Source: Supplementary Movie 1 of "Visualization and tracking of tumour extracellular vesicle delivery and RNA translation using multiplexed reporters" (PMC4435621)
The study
The authors fuse fluorescent proteins to a palmitoylation signal, which targets them to cell membranes, so that vesicles released by the cells can carry the label. They test the reporters for imaging vesicles in culture and in mouse tumours.

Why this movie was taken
It tests whether the reporters can be used to follow single vesicles next to living cells at high resolution. The recipient cells are human embryonic kidney 293T cells stably expressing PalmGFP (green, cell membranes). EVs isolated from other 293T cells expressing PalmtdTomato (red) were added to them. There is no drug treatment. It is a single-panel, two-colour live confocal recording at 37 °C and 5% CO2, begun 2.45 h after the EVs were added (written this way in the paper). The printed clock, in minutes and seconds, runs from 00:00 to 10:12 over 70 frames, so about 9 s per frame if evenly spaced. Scale bar 20 µm.

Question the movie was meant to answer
Where are the red vesicles relative to the green cells, and what, if anything, happens to their positions and to the nearby cell membrane over about 10 min?

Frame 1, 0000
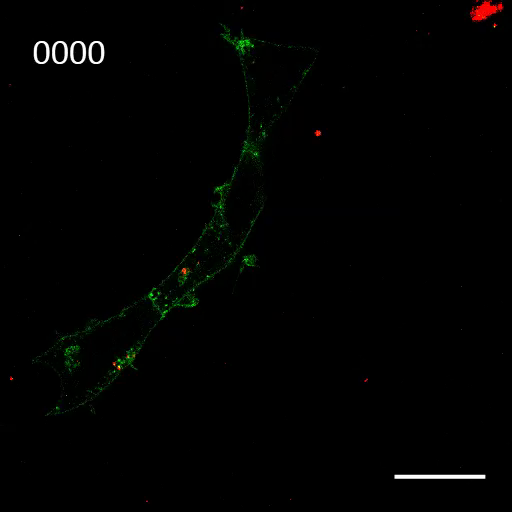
Three 293T cells lie end to end, and PalmGFP outlines them because palmitoylation anchors it to the inner leaflet of the plasma membrane. Palmitoylated proteins also cycle through Golgi and endosomal membranes, which probably accounts for the PalmGFP puncta and clusters inside the cells; the large unlabelled areas are cytoplasm and nuclei. The membrane is ruffled in places, with curled folds on the middle cell's flanks and a small membrane body beside it trailing a thin thread.

The added EVs carry PalmtdTomato from their donor cells. In other work, cells bind EVs at the surface and take them up mostly by endocytosis or macropinocytosis, then carry them in endosomes toward lysosomes; direct fusion seems less common. The recording can test whether vesicles stay put, ride with the membrane or travel inside.

At 2.45 h, some EV material is already associated with cells. In the middle cell, a spot about 1 µm across lies well within the outline against a PalmGFP-positive structure, and several smaller ones sit among PalmGFP puncta along the lower cell's edge. This suggests endosomal uptake, though one optical section cannot exclude EVs in surface folds. Other EVs remain off the cells, including a large aggregate. Spots this size are probably clusters, since single EVs fall near or below the resolution limit.

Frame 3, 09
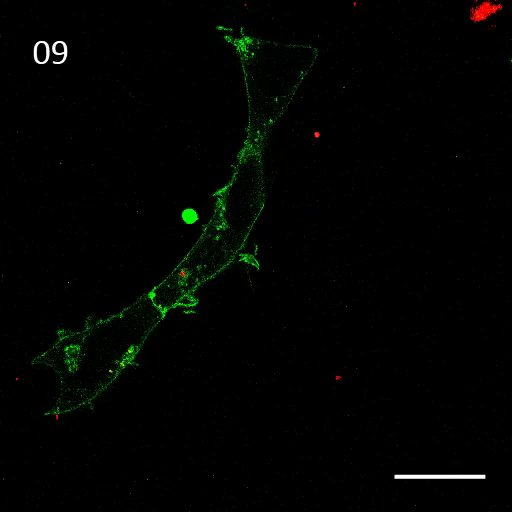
The cells are reshaping their surface within seconds, while the EV material inside barely moves. The middle cell's curled flank fold straightens into a spike, and the membrane body beside it flattens into a crescent with fine threads. That speed fits actin-driven ruffles and filopodia, although flaps swinging through the optical section would look similar.

The large PalmtdTomato spot in the middle cell stays within about a micrometre of its start, still against the same PalmGFP structure, as expected for cargo held in a slow or tethered endosome. The lower cell's spots shift slightly among its PalmGFP puncta; their greater overlap is weak evidence of mixing, because PalmGFP is brighter throughout this frame.

Outside, most small EV spots change place between frames, consistent with diffusion, while one beside the upper cells holds still, probably stuck to the coverslip. One EV spot now touches the lower cell's tip, but binding is unproven. A bright, round PalmGFP body, about 3 µm wide, appears beside the middle cell without a visible bud, so it is probably a floating bleb or debris.

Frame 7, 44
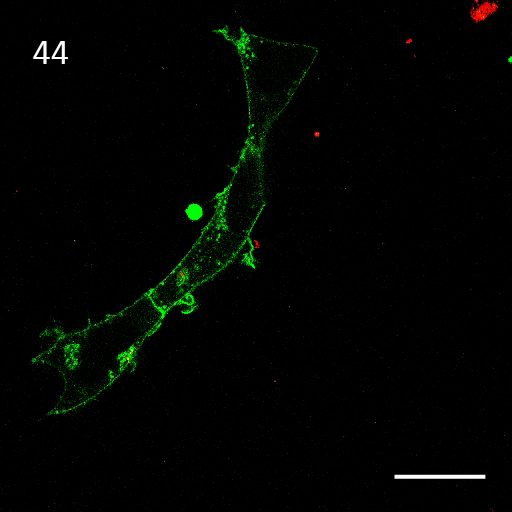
The middle cell keeps remodelling its surface, and a flank protrusion now lies close to an EV cluster. The supposed separate membrane body is better read as part of the cell: a thin stalk progressively joins it to the plasma membrane, so it is probably a ruffle or flap whose base lay outside the optical section. EV signal appears beside it by clock 35 and is larger at 44, about a micrometre from the stalk. This may be early capture, or simply diffusion past it. Near the cell junction, another fold curls into a hook, as actin-driven ruffles can, but carries no visible EV.

The EV at the lower cell's tip was gone by clock 17, so that contact was not stable. Inside, the middle cell's spot remains against its PalmGFP structure, while the lower cell's spots shuffle within their cluster, consistent with confined endosomes. The round PalmGFP body wanders only a few micrometres; a faint thread from the cell may tether it.

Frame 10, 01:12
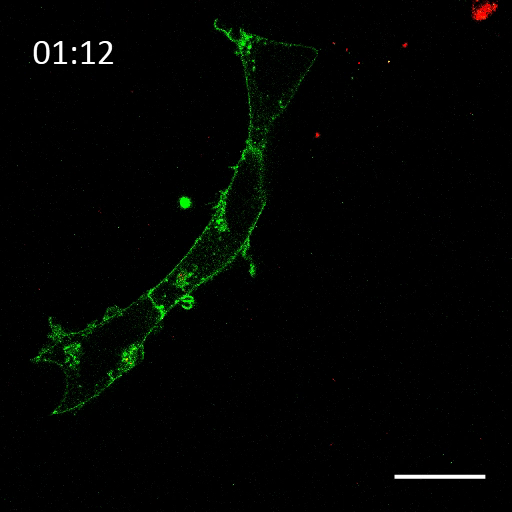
The EV cluster beside the middle cell was not captured. By clock 54 an EV spot, probably the same one, lies about 4–5 µm farther out, and by 01:03 none remains near the flap. This favours the earlier alternative of a passing encounter. The flap itself narrows into a wavy strand with a knob at its tip, while the hook near the cell junction closes into a loop. Such closure could precede macropinocytosis, but the loop is still outside the cell and holds no visible EV.

The lower cell raises new folds along its flank, and the upper cell's tip extends a curling protrusion, so ruffling is general and occurs without EV contact. The internal EV spots remain with their PalmGFP structures.

Several small EV spots now lie in a loose group off the upper cell's corner. Some nearly hold position between frames, so they are probably stuck to the coverslip or to unseen cell threads. The round PalmGFP body drifts away and its profile shrinks, probably as it leaves the optical section.

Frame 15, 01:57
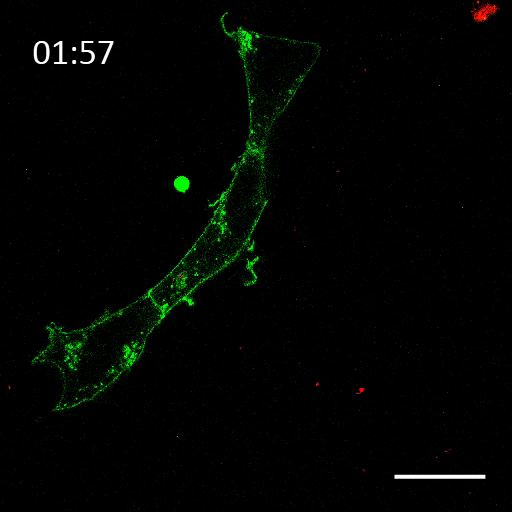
The cells keep turning over their surface folds, but no EV visibly enters through one. The loop near the cell junction collapses into a short knob by about 01:30, and no vacuole appears beneath it, so this closure looks more like ruffle retraction than macropinocytosis. The fold on the lower cell's flank also flattens, while the middle cell's flap lengthens into a kinked strand whose attachment partly leaves the section. More discrete PalmGFP puncta show up inside the middle and lower cells from about 01:39, probably endosomes, though a slight focal change could also reveal them.

The middle cell's EV material stays with its PalmGFP structure, but its PalmtdTomato is down to about half its starting signal. The stuck aggregate outside the cells has fallen to about 60% over the same time, so bleaching of material that stays in the beam is a likelier main cause than degradation. The lower cell's EV spots keep shuffling, then become hard to see at 01:57, probably because they left the section.

Outside, the EV spot beside the upper cells fades in place from about 01:30 and is not visible by 01:48. It does not move away first, so it may have left the optical section while still held. Most of the corner group also disperses after 01:39, so those EVs were at most loosely held. The round PalmGFP body did not leave for good: it regained its full profile by 01:21.

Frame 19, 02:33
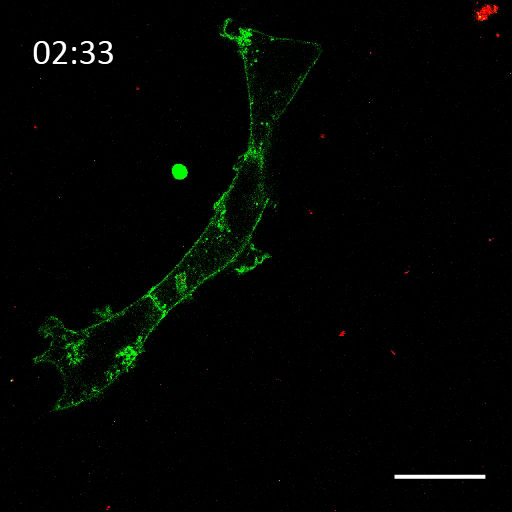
The lower cell meets an EV cluster at a small fold on its upper flank, but the contact is brief. PalmtdTomato signal sits on the fold at 02:06 and is gone by 02:15, with no matching spot beneath the membrane, so it more likely diffused off or left the section than entered. The fold keeps growing until 02:33; EV contact need not have triggered this, since other folds grow without it.

EV spots reappear inside the lower cell's PalmGFP cluster at 02:15 and 02:24, supporting movement through the section rather than degradation. The middle cell's faint EV material remains with its PalmGFP structure, as expected for retained endosomal cargo.

The middle cell's kinked flap bows into an arc and by 02:33 joins the flank as a broad fold, while the knob near the junction flattens, both consistent with continuing actin-driven ruffling. Outside, an EV spot returns beside the upper cells at 02:24, within about 1 µm of the site where the earlier one faded and nearly as bright. It is therefore probably the same EV back in focus, still held by the coverslip or an unseen thread. One EV spot about 6 µm beyond the lower cell's tip stays within a couple of micrometres throughout, so it is probably tethered too.

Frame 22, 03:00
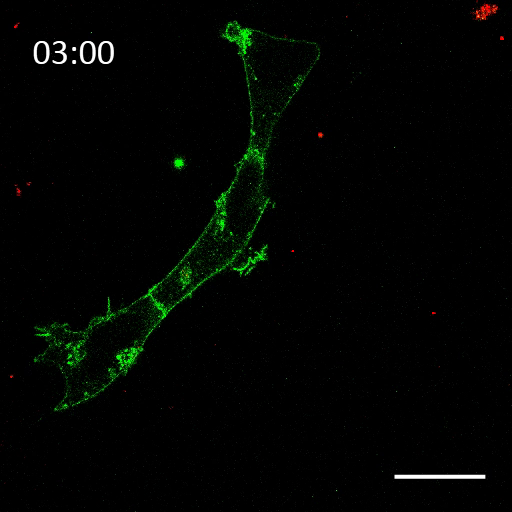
The lower cell reorganises its surface from broad folds into thin fingers. The flank fold that briefly met an EV cluster flattens while a straight spike rises from it by 02:42, reaches about 4 µm and persists to 03:00. The curled fold at the cell's free end also gives way to short fingers. This suggests that actin shifts from sheet-like ruffles to filopodia-like bundles, though a ruffle seen edge-on could look similar. No EV sits on the spike. The upper cell's hook curls into a ring about 3 µm across, also without visible EV; an earlier loop collapsed, so this need not become a macropinosome.

The middle cell keeps its EV material within the PalmGFP structure even as that structure grows rounder, supporting enclosed, retained cargo. The lower cell's EV spots flare at 02:42, then fade, consistent with endosomes crossing the section.

Two outside EV spots, beside the upper cell and beyond the lower tip, hold within about a micrometre and are probably tethered; most others relocate between frames, as diffusion predicts.

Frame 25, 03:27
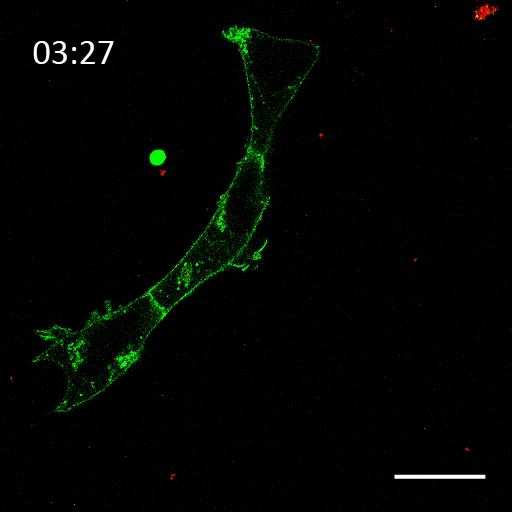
The upper cell retracts its ring-shaped ruffle rather than sealing it inward: the ring narrows by 03:18 and is a compact PalmGFP tuft by 03:27, with no vacuole visible beneath it. This is the second loop to collapse this way, so these folds look like ruffles that fail or simply recoil, not macropinosomes carrying EVs. The lower cell's spike persists to 03:18, then gives way to short stubs, consistent with actin bundles turning over.

EV spots come within about 2 µm of the middle cell's flap at 03:09 and 03:18 but are gone by 03:27, while the flap thins, so proximity again did not lead to visible capture. One small EV spot now touches the upper cell's far edge; a single frame cannot show binding.

Inside, the middle cell's EV material stays in its PalmGFP structure, now ringed by more puncta, probably neighbouring endosomes. An EV spot reappears at the inner edge of the lower cell's cluster, again fitting endosomes that move through the section.

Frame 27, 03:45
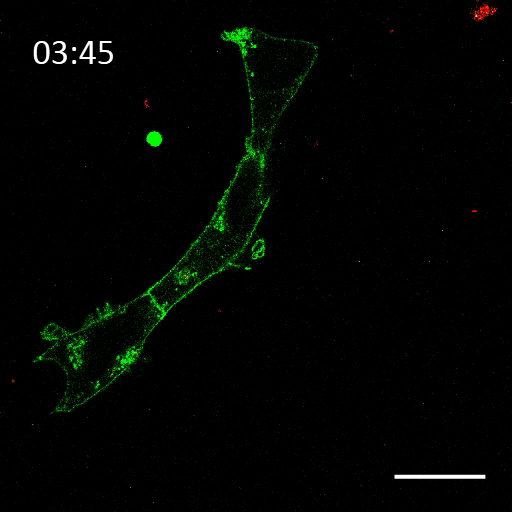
The middle and lower cells both curl surface folds into closed profiles, again without visible EV cargo. The middle cell's flap, open strands at 03:27, forms a ring about 5 µm long by 03:36, then tightens into a double loop by 03:45. The loop appears separate from its stalk, but the connection may lie outside the optical section. Fingers at the lower cell's free end give way to a loop about 4 µm across, which persists to 03:45. Both fit actin-driven ruffles folding over. Since they stay outside the cell bodies and earlier loops collapsed, closure alone does not show macropinocytosis.

The EV at the upper cell's far edge is gone by 03:36, so that contact left no lasting capture. The middle cell's EV material stays with its PalmGFP structure, supporting retention in a slow endosomal compartment. Outside, the EV beyond the lower tip barely moves, whereas the one beside the upper cell shifts about 2 µm and fades, suggesting a loose tether.

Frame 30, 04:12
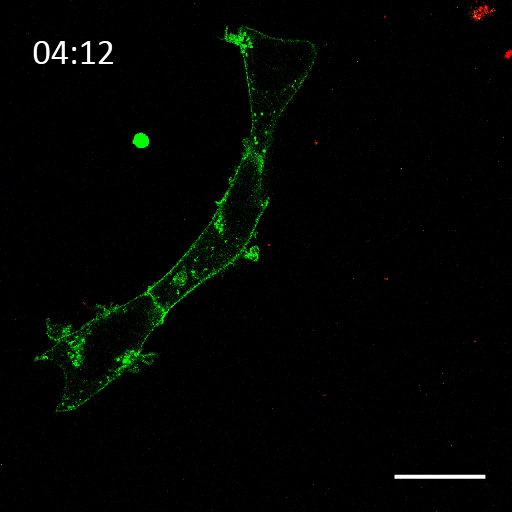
The middle cell draws its looped ruffle back to the flank. The double loop compacts step by step, and by 04:12 it is a knob against the plasma membrane with no visible EV and no vacuole beneath. This fits recoil, as with the earlier loops, and places the apparently detached loop back with the cell. The lower cell's end loop opens into a hook, while a new fold, about 4 µm long, grows beside its PalmGFP cluster, so ruffles retract and extend at the same time.

The lower cell shows an EV spot about 1 µm inside its flank outline at 03:54, above the PalmGFP cluster and absent at 04:03. Similar spots lay at this inner edge at 03:18 and 03:36, next to PalmGFP puncta. Endosomal cargo crossing the section would explain them better than an EV touching the cell from outside, though I cannot show that they are one object. Another EV lies about 2 µm from the middle cell's knob at 04:12, with capture undemonstrated. The middle cell's EV signal fades while its PalmGFP structure remains, probably because it leaves focus.

Outside, the EV beyond the lower tip is absent from its site from 03:54, so its tether has failed or it has left the section, whereas the one beside the upper cell holds still throughout.

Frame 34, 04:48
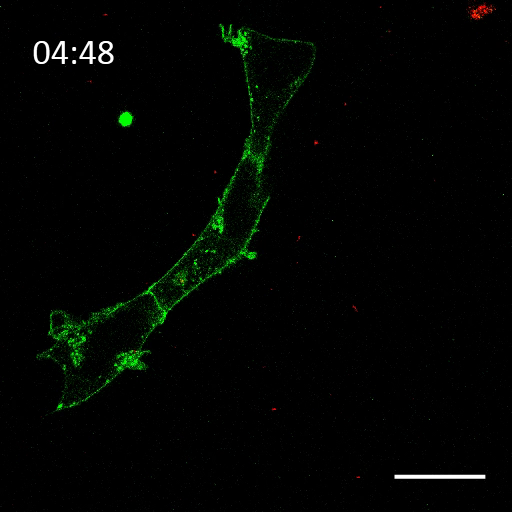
The middle cell is holding on to its internal EV cargo: PalmtdTomato signal returns to the same PalmGFP structure at 04:21 and remains visible through 04:48. This supports the earlier view that it had only left focus, as expected for a slow endosome whose contents sit at different depths.

The surface keeps turning over around it. The middle cell's knob opens into a small ring by 04:39, then shortens to a stub without a visible vacuole, again favouring recoil. The lower cell's hook rebuilds into a loop about 5 µm across, while the upper cell extends two thin fingers, probably filopodia. No clear EV rides on any of these.

The lower cell holds an EV spot at the base of its flank ruffle in every frame from 04:21 to 04:48. The spot stays within about 1 µm, brightest at 04:39, against the PalmGFP cluster on the inner side of the outline. Unlike the brief contacts outside, this lasts about 27 s, so it is retained EV material, probably in an endosome; one section cannot exclude a surface fold, and its arrival was not seen. Other EVs pass within a few micrometres of the middle cell without proven binding. The EV beside the upper cell stays fixed in every frame, strengthening the case for a tether.

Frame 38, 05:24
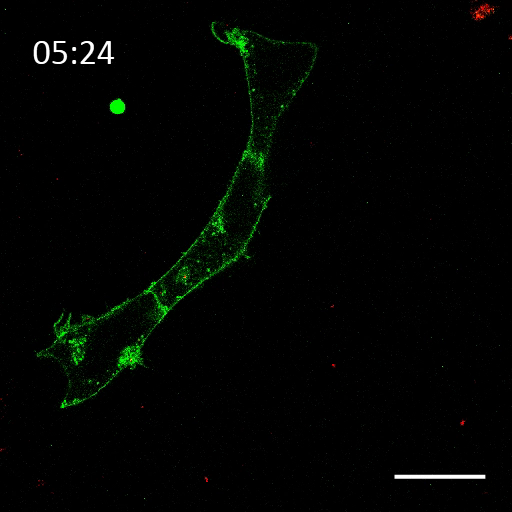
The middle cell keeps its EV cargo inside what increasingly looks like a membrane-bound compartment. By 05:24 its PalmGFP structure has a roughly ring-like outline about 3 µm across, with the PalmtdTomato spot inside it and a little over a micrometre from its 04:48 position. This strengthens the case for a large endosome or endosome cluster, although the section cannot show that the ring is closed.

The cells continue to exchange one surface form for another. The upper cell's fingers bend and give way to a curved hook, the lower cell's end loop lasts until 05:15 and then opens into fingers, and the middle cell's stub thins to a small spike. The lower cell's flank ruffle compacts into a tuft with short spikes. PalmtdTomato appears within this tuft at 05:06 and again, at almost the same place, at 05:24. That repeat favours retained material in endosomes, or trapped in folds, over an EV passing by.

An EV cluster touches the flank near the upper junction at 04:57 but is gone by 05:06, another contact without visible capture. The tethered EV beside the upper cell is clear until 05:06, then leaves only a weak trace near its site, so it more likely left focus than detached.

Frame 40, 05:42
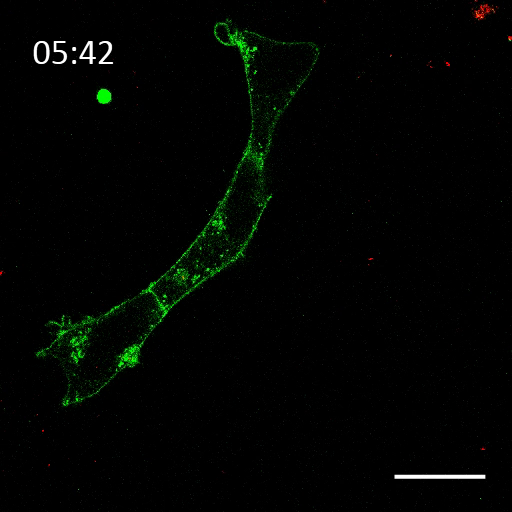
The upper cell folds its hooked ruffle into a closed profile: the open hook curls inward by 05:33 and becomes a ring about 4–5 µm long by 05:42. The ring still projects beyond the cell body from a PalmGFP-rich base and holds no visible EV. Actin-driven curling probably shapes it, but its earlier ring recoiled, so this closure is not yet evidence of macropinocytosis.

The lower cell meanwhile draws in its flank spikes, leaving a compact tuft. The PalmtdTomato in the tuft is hard to see from 05:33, as cargo leaving focus would be. Its free-end fingers bend and splay. Behind them the whole free end is retracting: its lower corner has moved about 2 µm toward the cell body since 04:48, faster than before, while the upper cell's far corner stays put. This is therefore the cell pulling in, probably by losing adhesion or contracting, rather than stage drift. The middle cell's small spike shortens almost completely.

The middle cell retains its EV spot in the same PalmGFP structure, though both look less distinct at 05:42, probably from a small depth change. An EV comes within about 2–3 µm of the lower cell's upper flank at 05:33 but is gone by 05:42. The EV beside the upper cell shows only a trace at its site.

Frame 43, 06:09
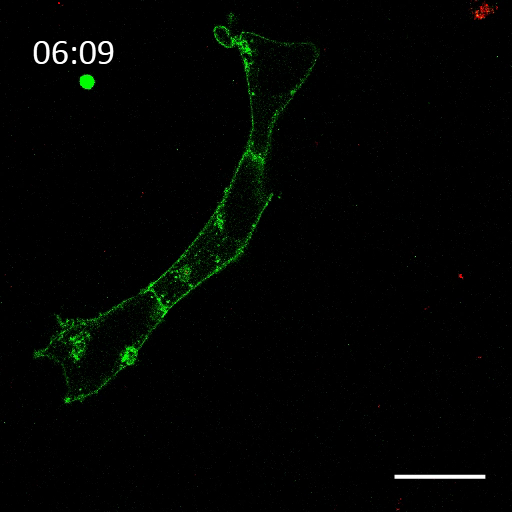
The upper cell holds its ring-shaped ruffle for the whole interval, about 4–5 µm across and joined to the PalmGFP-rich edge by a narrow neck. It neither recoils nor moves inward and carries no clear EV, so it remains an external fold. The lower cell retracts its splayed free-end fingers to short stubs, and its lower corner draws in by nearly another micrometre. Its flank tuft shrinks to a rounded, hollow-looking profile about 4 µm wide, which could be a folded ruffle or clustered endosomes. No clear EV signal marks it.

In the upper cell's neck, two bright PalmGFP puncta appear at 05:51, change position by 06:00 and are gone by 06:09, probably mobile carriers crossing the section. The middle cell's EV compartment, by contrast, stays within about 1–1.5 µm, with PalmtdTomato faint but still visible at 06:09.

Outside, most EVs relocate without clear contact, while a faint trace persists at the site of the tethered EV beside the upper cell, as if it sits just out of focus. The round PalmGFP body moves about 2–2.5 µm per frame. That step would suit diffusion of a body this size, but it has headed away from the cell in one overall direction for several minutes, so slow medium flow probably carries it and a tether to the cell is unlikely.

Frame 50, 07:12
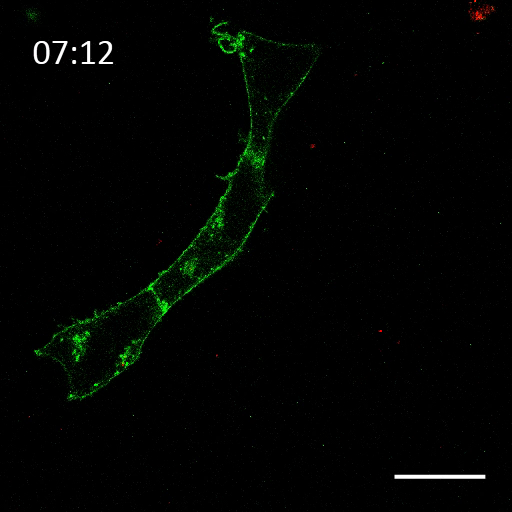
The upper cell opens its ring-shaped ruffle rather than internalising it. By 06:18 a gap shows on the side facing the cell as the rim curls inward, and from 06:45 a second fold lies over it and lengthens into a strand. By 07:12 the first fold is an inward curl about 4 µm across, still outside the cell body and with no visible EV. So even a ruffle that looked closed for about half a minute can reopen, probably as its actin support turns over. The middle cell puts out a new curved finger, about 4 µm long, on its flank below the upper junction between 06:54 and 07:03. No EV is near enough to have visibly prompted it.

The middle cell's EV signal stays with its PalmGFP compartment, becoming indistinct at 07:12 after the compartment shifts about 2 µm, a move consistent with a slowly jostled endosome. In the lower cell, PalmtdTomato returns to the flank cluster at 06:27, where it was seen at 05:24, and another spot appears there at 07:12 as the cluster loosens. This favours EV cargo kept in endosomes, though surface folds are not excluded.

One EV off the upper junction holds position from 06:45 to 07:12. It appears within about 1 µm of the faint trace beside the upper cell, so it is probably the same tethered EV back in focus; others relocate without contact.

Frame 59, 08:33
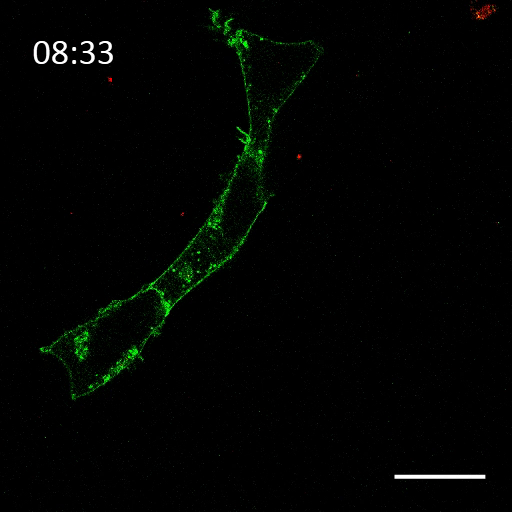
The middle cell keeps its EV cargo enclosed: PalmtdTomato reappears inside the PalmGFP compartment at 07:21 and is clearest at 07:57–08:06, when a ring about 3 µm across surrounds it. The signal is weak again by 08:33, and its repeated return favours cargo shifting through the section over loss. Discrete PalmGFP puncta become more obvious nearby, probably endosomes, though a small focal change could reveal them too. EV spots also flicker within the lower cell's cluster, which lengthens along the flank.

The middle cell's curved finger broadens into a lobe by 07:39–07:57, then flattens, while thin fingers rise at the upper junction and persist. The upper cell's curled strands break up into compact tufts. The lower cell's end bows about 1 µm into the middle cell from about 07:57. By now its two free-end corners have drawn in about 3 and 7 µm toward that neighbour since the start, so the bow may be the retracting cell pushing on the shared contact, though a change in tension across it would look similar.

An EV touches the middle cell's flank at 07:57 without visible entry, and a larger cluster about 2–3 µm away at 08:15 does not stay. The EV off the upper junction shifts about 3 µm closer to the cells, so any tether is loose or moving with something unseen.

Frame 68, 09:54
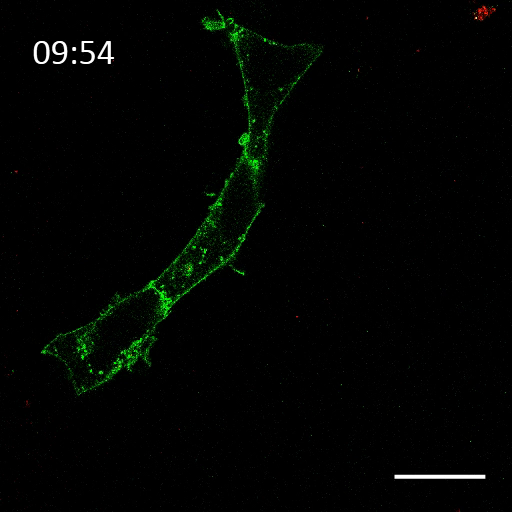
The cells renew their surface projections once more with no EV visibly on them, so the remodelling continues without evident EV contact. The fingers at the upper junction shorten by 09:09 and give way to a ring about 2–3 µm across by 09:45; it stays outside the cell body and looks empty, as with earlier ruffles that recoiled. The middle cell's flanks sprout a finger on each side, faint at 09:45 and distinct at 09:54, the longer about 4 µm, while the lower cell's flank fans into branching fingers. This fits fresh actin-driven protrusion, though a small focal shift could add to it. The lower cell's bow into its neighbour is still present at 09:54, with PalmGFP puncta collecting along the contact, so whatever force pushed the contact forward has not visibly eased.

PalmtdTomato is faintly visible again in the middle cell's PalmGFP compartment at 09:54, displaced only about 1 µm, supporting retained endosomal cargo. Outside, the EV off the upper junction creeps about 2 µm nearer the cells by 09:18 while fading, then is gone by 09:27, still about 5 µm away. It left the section or came loose without reaching the cell.

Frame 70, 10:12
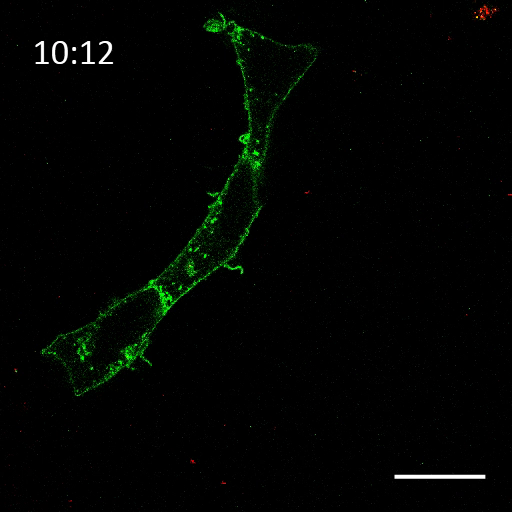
The middle cell ends the recording with its EV cargo still in the same compartment: PalmtdTomato is clearest at 10:03 and faint at 10:12, within the PalmGFP structure, which has moved less than a micrometre. Over ten minutes this favours retention in a slow, probably endosomal compartment, though its identity is untested.

The cell's longer finger, straight at 10:03, bends into a hook by 10:12, consistent with a flexible actin-supported protrusion. The lower cell's branching fingers reduce to one main finger about 3 µm long, while the small ring at the upper junction persists outside the cell. The upper cell's far corner rounds and draws back about 1 µm, suggesting slight edge retraction. None carries visible EV.

One EV spot off that corner stays within about a micrometre, probably tethered; most others relocate. The movie therefore shows EV material already inside cells and passing contacts outside, but no visible entry or fusion, which sparse sampling in one section could miss.

